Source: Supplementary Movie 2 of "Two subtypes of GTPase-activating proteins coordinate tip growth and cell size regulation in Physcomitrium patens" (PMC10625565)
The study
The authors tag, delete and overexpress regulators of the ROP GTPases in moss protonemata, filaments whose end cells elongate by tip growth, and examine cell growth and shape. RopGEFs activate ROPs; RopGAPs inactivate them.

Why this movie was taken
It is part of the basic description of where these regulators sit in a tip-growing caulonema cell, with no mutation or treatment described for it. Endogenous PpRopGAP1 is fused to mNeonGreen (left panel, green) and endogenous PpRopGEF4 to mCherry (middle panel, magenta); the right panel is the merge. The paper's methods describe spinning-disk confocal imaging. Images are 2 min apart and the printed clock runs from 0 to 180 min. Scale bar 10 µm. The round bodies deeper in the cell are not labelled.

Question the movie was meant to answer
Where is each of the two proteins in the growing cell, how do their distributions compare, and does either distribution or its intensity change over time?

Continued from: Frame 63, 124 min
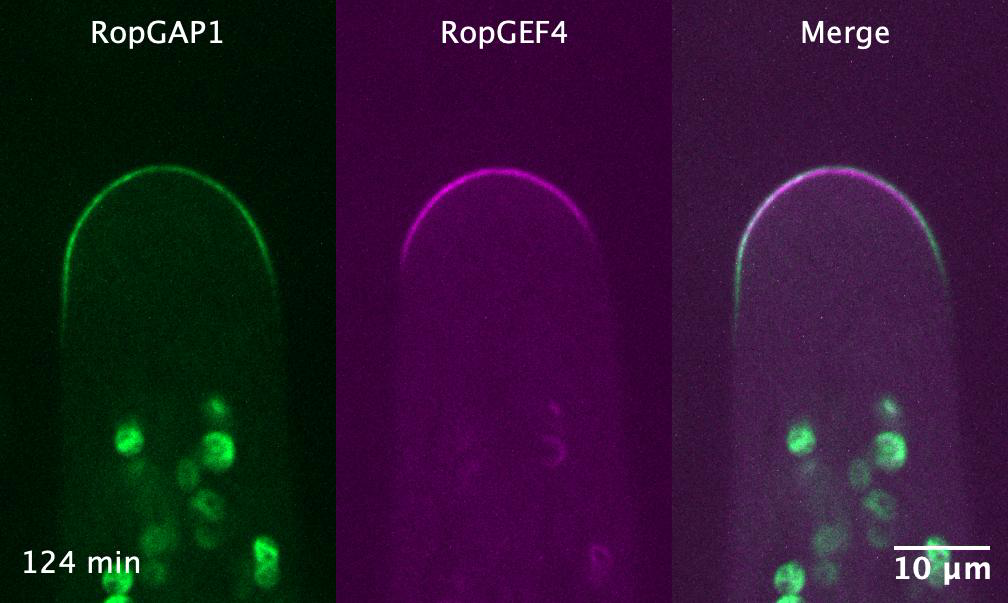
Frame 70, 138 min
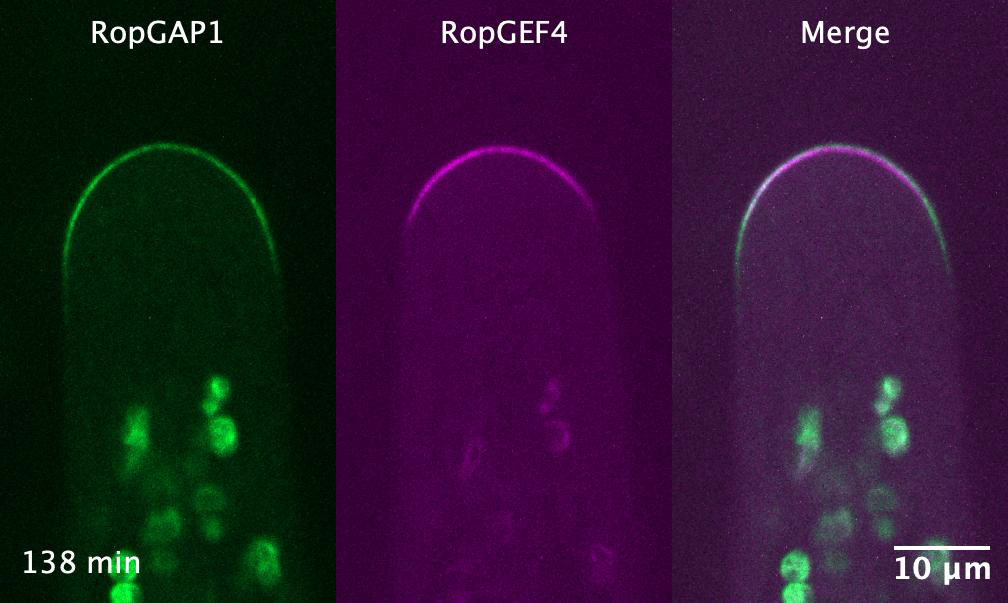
The cell recentres much of its growth site while it keeps elongating, ending most of the left lean that had lasted since about 98 min. RopGEF4 withdraws on the left from about 10 to 9 µm behind the apex, mostly after 128 min, while its right margin roughly keeps pace with the tip.

RopGAP1's trailing edge on the left also shortens by about 1 µm and its brighter part retreats, while its right reach changes little. The mismatch at 124 min was therefore a short delay, not lost coupling: RopGAP1 probably leaves the flank membrane later than RopGEF4, as it might if it follows ROP activity. RopGEF4's loss from the membrane slows and its signal settles at a low level, while RopGAP1 holds steady.

The apex gains about 2.4 µm in 14 min, near 10 µm per hour, mostly after 126 min, without visibly bending toward the earlier lean. The probable chloroplasts follow unevenly: those at the front right nearly keep up, while the left one and a rear right one lag.

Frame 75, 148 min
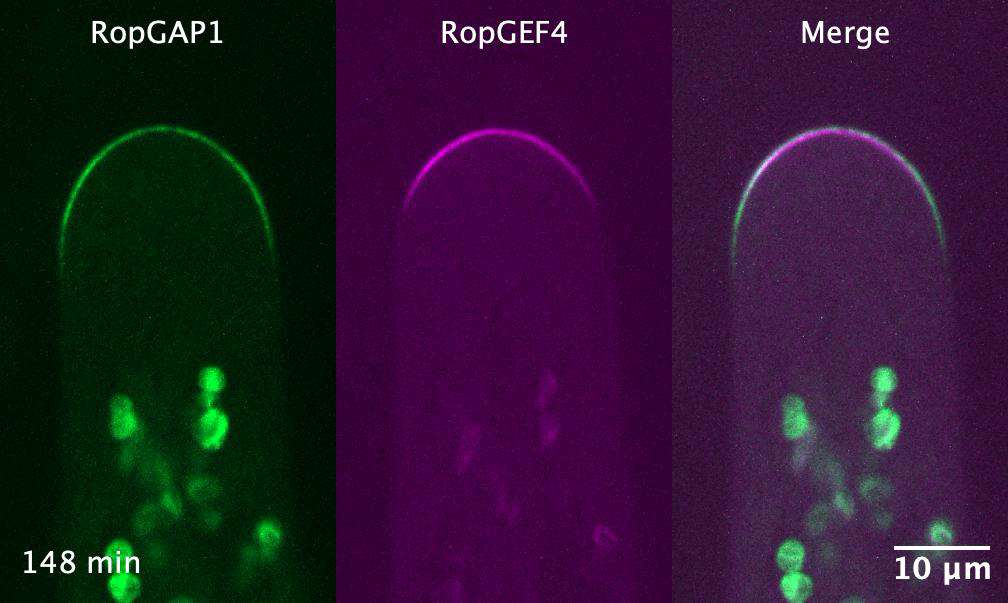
The cell keeps elongating with its growth site almost recentred, and it no longer overshoots to the other side as it did near 80 min. The apex gains about 1.8 µm in 10 min, near 11 µm per hour, mostly between 140 and 146 min. RopGEF4 barely changes relative to the tip: it still reaches about 8.5 µm on the left and 7.5–8 µm on the right.

RopGAP1's faint trailing edge on the left shortens by perhaps 2 µm while its right reach holds. RopGAP1 thus evens out after RopGEF4 has settled, which supports delayed release from the flank, though focus could affect so weak a margin. Neither protein shows a sustained intensity change. The slight leftward move at the end includes the flanks and chloroplast-like bodies, so it isn't steering.

The elongated left body resolves into two as the front one moves forward and outward, so the single lagging body I described at 138 min was probably an overlapping pair.

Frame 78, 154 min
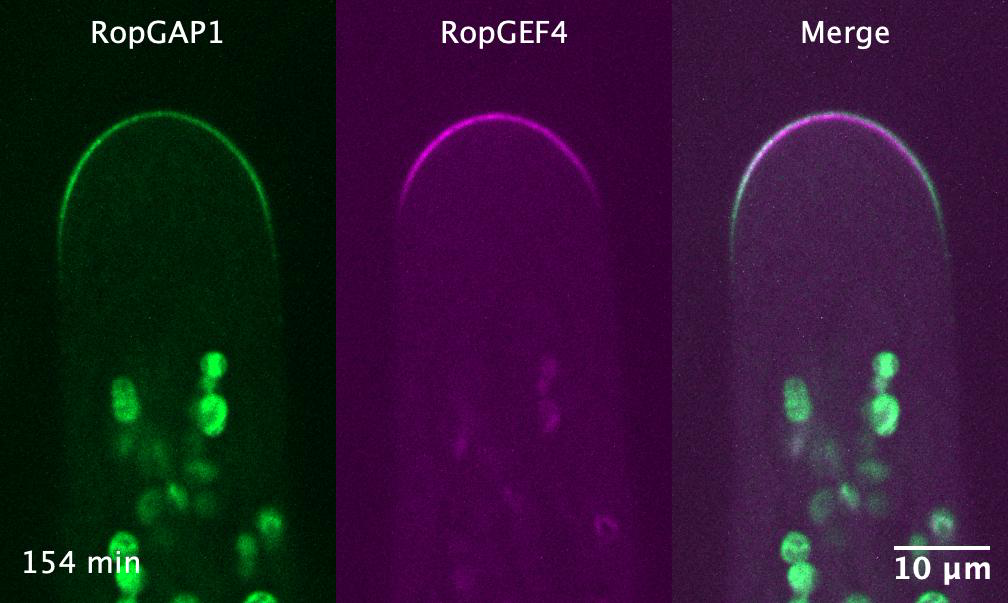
The cell advances in a brief spurt, and both regulators spread down both sides of its dome instead of tilting again. The apex gains about 1.6 µm in 6 min, near 16 µm per hour, mostly before 150 min and after 152 min. Even the rear chloroplast-like bodies step forward at the same moments, though less far, so part of this may be a shift of the whole cell; I would not call it an acceleration.

Both lower margins of RopGEF4 lag slightly as the apex moves on, so its cap lengthens by somewhat under 1 µm on each side, to about 9.5 µm on the left and 7.5–8 µm on the right, a slight left lean. RopGAP1 lengthens by a similar amount on both flanks and still encloses it. Removal from the flanks probably lags briefly behind loading at the apex. Such faint margins are sensitive to focus, so this remains tentative.

RopGAP1 stays stronger on the shoulders, especially the left, than at the apex, while RopGEF4 peaks over the dome. RopGEF4's total membrane signal steps up by about a tenth at the end as its cap lengthens; RopGAP1's does not change.

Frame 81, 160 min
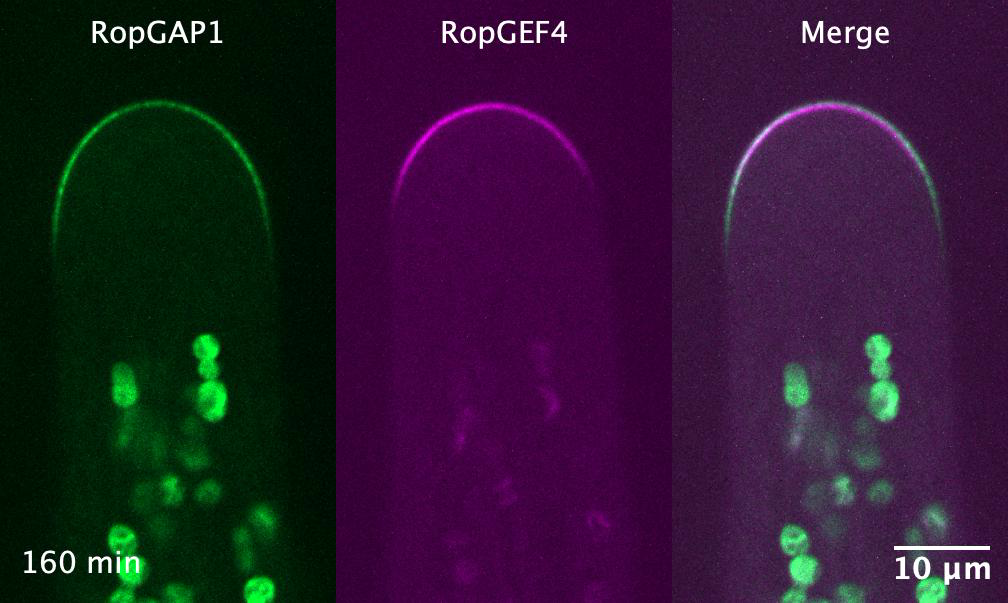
The cell returns to its usual pace, and its growth site starts to lean left again. The apex gains about 1.1 µm in 6 min, near 11 µm per hour, with almost no advance before 156 min. The spurt at 154 min was therefore not a sustained acceleration.

RopGEF4 lengthens on the left from about 9.5 to 10.5 µm behind the apex, while the right margin shortens to about 7 µm, mostly after 158 min. The even spread noted at 154 min is thus giving way to a tilt. RopGAP1 still encloses it, with nearly unchanged reach on both flanks, so it has not yet followed. RopGEF4's membrane signal keeps the higher level reached at 154 min, or rises slightly, and RopGAP1 shows no clear change.

The front chloroplast-like bodies advance about 1.5–1.8 µm, further than the apex, while several rear ones move less. A rigid shift of the whole cell cannot explain that difference; the cytoskeleton is probably repositioning them individually. The slight leftward move includes both flanks, so it is not steering.

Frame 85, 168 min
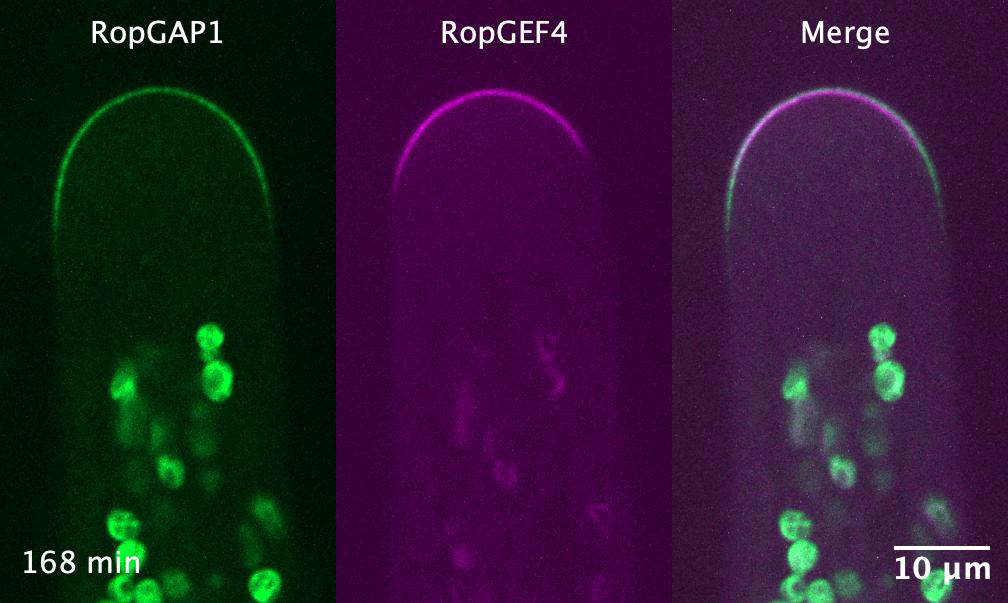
The growth site holds its renewed left lean as the cell elongates. RopGEF4 stays at about 10.5 µm behind the apex on the left and ends near 6.5–7 µm on the right, leaving the right shoulder clearly RopGAP1-only. The more even cap of 154 min was therefore another temporary state. RopGAP1 now starts to follow, gaining slightly on the left and losing slightly on the right, each by less than 1 µm. RopGEF4 probably leaves the membrane first, with RopGAP1 following later, as I proposed at 138 min, though a small focal change could also shorten a faint margin. RopGEF4's total membrane signal slips by about a tenth from its level at 160–162 min; RopGAP1's changes less.

The apex gains about 1.5 µm in 8 min, near 11 µm per hour, with almost no advance from 164 to 166 min and the largest step after it. It does not visibly bend.

Two chloroplast-like bodies advance about 2 µm, more than the apex, while the front left one barely moves, consistent with individual repositioning.

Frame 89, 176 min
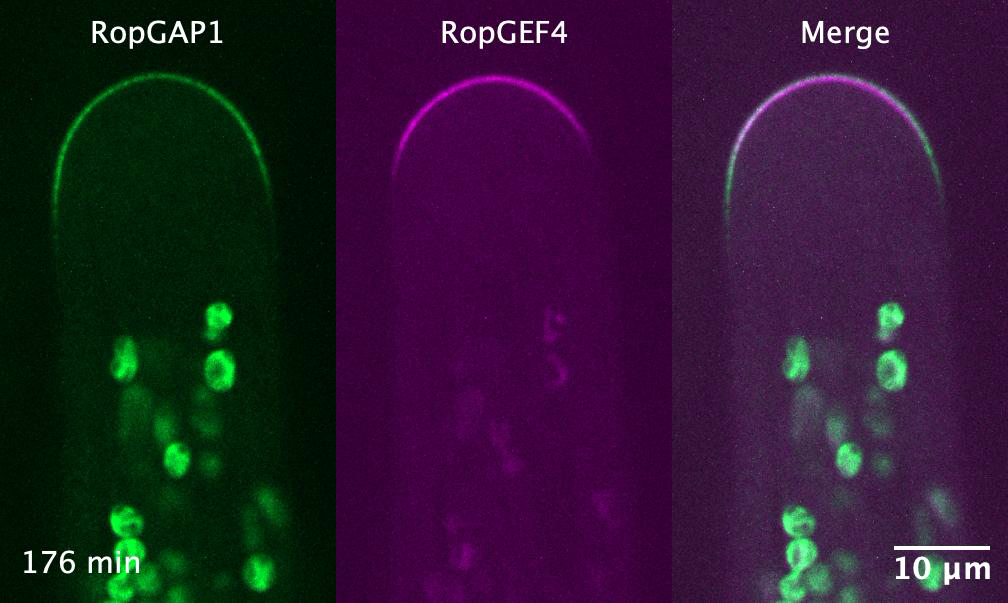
The cell keeps elongating behind a growth site that stays tilted left, a lean that has stopped growing but hasn't recentred. RopGEF4 still reaches about 10 µm behind the apex on the left and about 7 µm on the right, so its margins keep pace with the tip. RopGAP1 still encloses it and holds its left reach, while its right flank ends about 1 µm nearer the apex, which fits the delayed following I proposed, though focus alone could cause part of so small a change. Neither protein shows a sustained intensity change.

The apex gains about 1.4 µm in 8 min, near 11 µm per hour, with the largest step before 170 min and almost none from 172 to 174 min. Tip growth again proceeds at its usual pace under an off-centre cap; any turn toward the lean is too small to see over 8 min.

The front left chloroplast-like body, which barely moved before, now advances about 2.5 µm as its outline narrows, probably partly by rotating, while the rear left ones hardly move. Its earlier lag was temporary.

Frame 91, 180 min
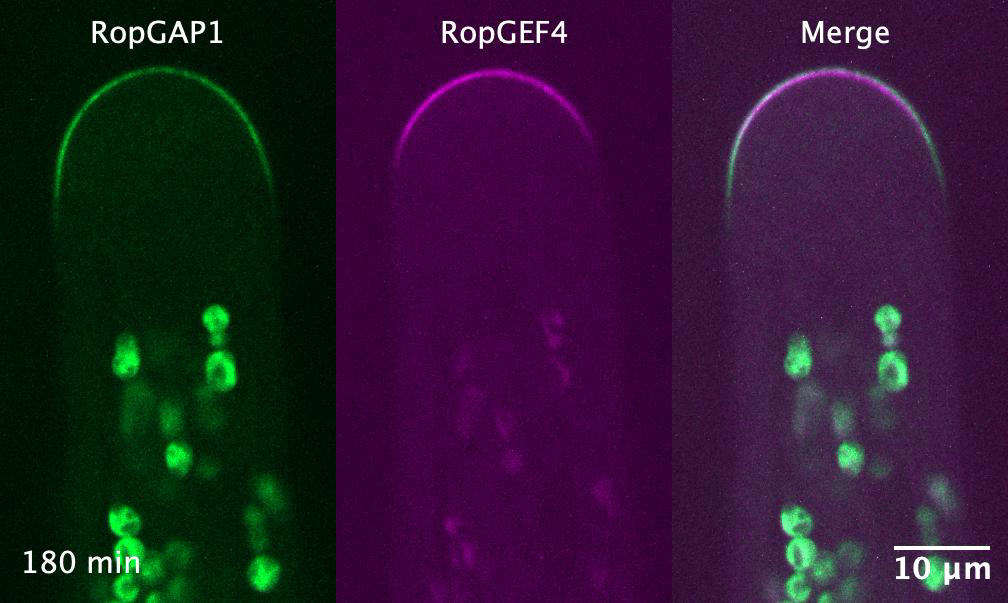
The cell ends the recording still elongating, with both regulators carried forward on the tip and the left lean unresolved. The apex gains about 0.6 µm in 4 min, near 10 µm per hour. It seems to slip back slightly at 178 min, but the chloroplast-like bodies do too, so this is a shift in position rather than retraction; some of the short pauses I noted earlier may have the same cause. RopGEF4 still reaches about 10 µm behind the apex on the left and about 7 µm on the right, within the longer RopGAP1 zone, and neither clearly changes in intensity.

The tip has grown about 32 µm in three hours, near 11 µm per hour. It has not bent sharply, but it has moved about 1.5 µm to the left of the older wall, a deviation of 2–3°, toward the side on which RopGEF4 has mostly leaned. The nested arrangement persists while the cap's margins wander, so both proteins are probably renewed continuously at the advancing membrane. Coupling through ROP would fit their joint shifts, with RopGAP1 trailing, but ROP activity was not measured.

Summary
In tip-growing plant cells, active ROP at the apical membrane is known to direct secretion to one dome. Here the caulonema tip grows about 32 µm in 180 min, near 11 µm per hour, without obvious widening or a sharp bend. RopGEF4, the activator, caps the dome, as reported before for moss (PMC6473103), and RopGAP1, the inactivator, overlaps it and extends further down the flanks. This nested pattern moves with the tip, so both proteins are probably loaded at the front and lost at the rear continually. ROP activity is not shown, but the GAP-rich border could confine it.

The cap wanders. RopGEF4 leans right at 16 min, left by 50 min, very slightly right by 80 min and left again from about 98 min. It partly recentres by 138–148 min, then leans left from about 160 min to the end. RopGAP1 shifts the same way throughout, usually a few minutes later. The step down at 22 min, shared by membrane and cytoplasm, probably reflects illumination or detection. The drop at 52 min, when the membrane line also blurs, is mostly focus; it recovers over about 20 min.

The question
The movie answers the location question clearly. Both proteins occupy the apical plasma membrane, with a faint diffuse cytoplasmic signal. RopGEF4 reaches about 6–11 µm behind the apex, peaking over the dome; RopGAP1 reaches roughly 12–17 µm and is stronger on the shoulders than at the apex. The frames at 0, 64, 108, 154 and 180 min all show this.

Both distribution and intensity change. The nested order persists, but the margins shift, as 50, 80 and 116 min show. RopGEF4's membrane signal fluctuates slowly: it rises by about 40% from 88 to 114 min, falls back by about 142 min and partly rises again by 160 min. Cytoplasm and membrane sharpness stay steady meanwhile and RopGAP1 varies much less, so this is probably real gain and loss at the membrane. RopGAP1 mainly weakens and recovers at the very apex. So few cycles cannot establish a regular oscillation. Both signals are dimmer late than at 0 min, in cytoplasm as well, which is weak evidence for protein loss. This is one cell in one optical plane.

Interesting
1. The cap wanders for tens of minutes, and the tip drifts only about 1.5 µm left of its older wall, a turn of 2–3°. The drift tends to follow the left leans by 10–15 min, so the cap may steer weakly while growth averages over short tilts. I am fairly sure of the shifts and of the drift, but not of the link, which depends on which stretch of wall serves as reference. Test with z-stacks, a membrane marker and an active-ROP sensor, then displace RopGEF4 optogenetically.

2. RopGAP1's left–right shifts trail RopGEF4's by about 4 min across the movie, for instance around 28–36, 64–80 and 116–138 min. It may follow active ROP. Confidence is moderate for the delay and low for the cause. Test by cross-correlating membrane profiles from many cells, FRAP, and RopGAP1 mutants that cannot bind ROP.

3. The foremost chloroplast-like bodies sit about 17 µm behind the apex at 0 min, about 25 µm by 102 min, and stay near 24–25 µm to the end. The cell may hold a clear apical zone while moving the bodies individually; chloroplasts are known to be excluded from the caulonema tip (PMC3476433). Confidence is moderate for the spacing, though bodies outside the plane are missed. Test with chlorophyll z-stacks and actin or microtubule inhibitors.

